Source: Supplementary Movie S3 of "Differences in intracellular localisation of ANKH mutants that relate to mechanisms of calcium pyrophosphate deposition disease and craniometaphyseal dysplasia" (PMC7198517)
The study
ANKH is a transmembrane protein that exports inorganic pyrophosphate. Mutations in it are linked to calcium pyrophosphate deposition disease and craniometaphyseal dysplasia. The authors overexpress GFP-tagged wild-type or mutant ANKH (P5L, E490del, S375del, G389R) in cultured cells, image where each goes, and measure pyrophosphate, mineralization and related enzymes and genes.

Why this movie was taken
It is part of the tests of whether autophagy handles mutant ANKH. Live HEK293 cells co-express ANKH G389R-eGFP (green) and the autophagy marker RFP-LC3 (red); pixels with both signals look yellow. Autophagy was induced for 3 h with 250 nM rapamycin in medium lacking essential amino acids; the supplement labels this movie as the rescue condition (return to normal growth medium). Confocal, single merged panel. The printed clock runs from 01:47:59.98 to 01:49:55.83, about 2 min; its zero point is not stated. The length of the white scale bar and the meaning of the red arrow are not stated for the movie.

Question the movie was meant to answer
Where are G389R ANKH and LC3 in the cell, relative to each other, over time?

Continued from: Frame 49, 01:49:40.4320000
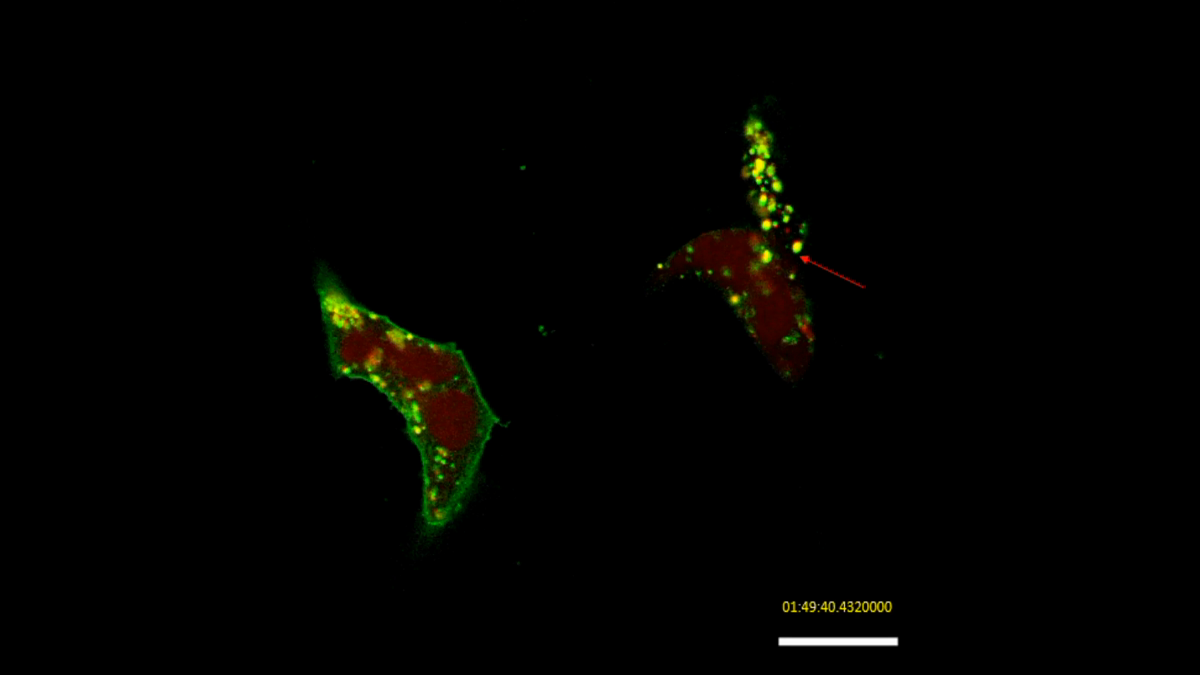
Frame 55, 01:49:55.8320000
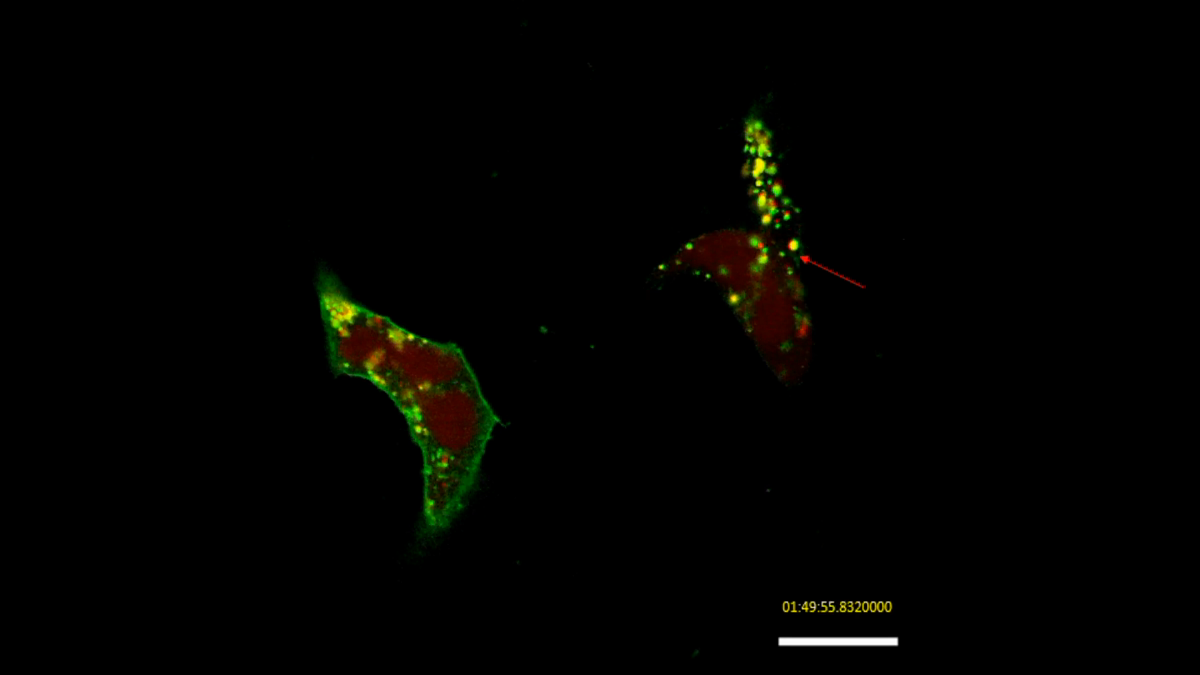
The larger compartments of the vesicle-rich cell still carry G389R ANKH and LC3 together at the end of this two-minute record, while smaller vesicles keep exchanging places. The arrowed compartment creeps about a third of its width farther with both markers, ending about two diameters from its starting point, and the inner-margin spot stays double-positive. ANKH-rich vesicles now fill much more of the gap between cluster and body than at the start.

Near the upper probable nucleus, the lobed double-positive group has opened into a short chain of ANKH spots, an LC3 spot and a smaller mixed spot, so some of its overlap was probably crowding, as at the cluster's base. Several vesicles in the lower cluster now show LC3 on their upper side, whereas the arrowed compartment has it on its inner side. Those differing directions argue against a whole-image shift, leaving local motion or neighbouring compartments.

The cell's tapering arm has lost between a third and more than half of its starting width, most toward its tip, by retraction or by thinning out of the plane. Diffuse LC3 has faded by about a third in both cells, against about a tenth for surface ANKH; uneven bleaching therefore tilts compartments toward ANKH without any loss of LC3.

The other cell keeps its surface ANKH, although near its lower tip the outer edge has spread from a line into a band, double-positive spots have faded and LC3-rich puncta are clearer inside. A tilting membrane, focus drift or vesicle movement could explain this; ongoing degradation remains unshown.

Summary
ANKH acts at the plasma membrane, which it reaches through the secretory pathway, and raises extracellular pyrophosphate; in HEK293 cells it does so by releasing ATP that is then converted outside [PMC7371198]. LC3 marks autophagic membranes once it is lipidated. Rapamycin and amino-acid loss promote autophagy; nutrient return should counteract this, although recovery itself cannot be read here.

Throughout 01:47:59.98–01:49:55.83, one cell or cell group kept G389R ANKH along its surface and in internal vesicles, many with LC3. The other had almost no edge signal and carried ANKH mainly in vesicles, including a packed cluster probably within a process. Its small ANKH carriers rearranged within 8–15 s, while most larger double-positive compartments persisted. The arrowed compartment travelled about two of its own diameters toward the cluster with both markers, mostly before 01:48:38.61, then paused and moved again from 01:49:32.68. LC3 caps at 01:48:38.61 were gone by 01:48:54.08, probably reflecting motion between channel exposures. The inner-margin compartment left its place by 01:49:17.20; a smaller double-positive spot about a diameter away was sharp by 01:49:32.68 and may or may not be the same one. The cell's tapering arm narrowed steadily, by a third to more than half, through retraction or thinning out of the plane. By the end, vesicles occupied more of the gap between cluster and body. Diffuse LC3 faded by about a third in both cells, probably bleaching. No fusion or degradation was demonstrated.

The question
The movie answers partly. G389R ANKH occupies the surface of one cell, where LC3 is not enriched, and vesicles in both. Many larger vesicles carry both markers throughout, as the first and last frames show. The arrowed compartment's joint displacement, between 01:47:59.98 and 01:48:38.61 and again between 01:49:32.68 and 01:49:55.83, is the best evidence for a shared or firmly attached compartment. Overlap is incomplete: small ANKH-rich vesicles and an LC3-rich streak remain distinct, and some mixed clumps resolve into separate spots (01:49:40.43, 01:49:55.83). Overlap does not show mutant disposal: wild-type ANK also occupies lysosomes in osteoclasts, and overexpressed F377del and S375del mutants were cleared mainly by proteasomes [PMC6200807]. Single-plane imaging, faster fading of RFP than eGFP, possible motion between exposures, and the absence of wild-type and untreated comparisons prevent conclusions about autophagic capture, degradation, or nutrient rescue.

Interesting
1. Surface ANKH differs sharply between the two cells. G389R is described as mislocalizing from the plasma membrane into cytoplasmic aggregates [PMC13356900], yet it lines one cell here. The vesicle-rich cell may have internalized it, failed to deliver it, or be stressed or expressing a different amount; its narrowing arm would fit a changing or retracting cell. The difference is clear, its cause unknown. Surface labelling with an extracellular tag, expression measurements and viability staining across many cells would test this.

2. ANKH and LC3 trace the same rim around a dim lumen in one cluster vesicle, most completely at 01:48:38.61 and partly before and after. ANKH may lie in the limiting membrane of an endosome or lysosome with LC3 conjugated to that single membrane, which needs the ATG16L1 WD40 domain [PMC5813257]; an autophagosome that fused with it is an alternative. Confidence is moderate for the rim, low for identity. Super-resolution imaging with LAMP1 and Rab markers, correlative electron microscopy, and comparison of ATG13 loss with ATG16L1 WD40-domain mutants would help.

3. An LC3-rich, ANKH-poor streak recurs at the outer margin, clearest at 01:49:01.71 and 01:49:32.68. It could be a tubule, aligned autophagosomes, or, if the tag faces the lumen, acidic structures with quenched eGFP. Confidence in its recurrence is fairly high, in its nature low. Fast volumetric imaging with LAMP1, bafilomycin, and an acid-stable ANKH tag would distinguish these.

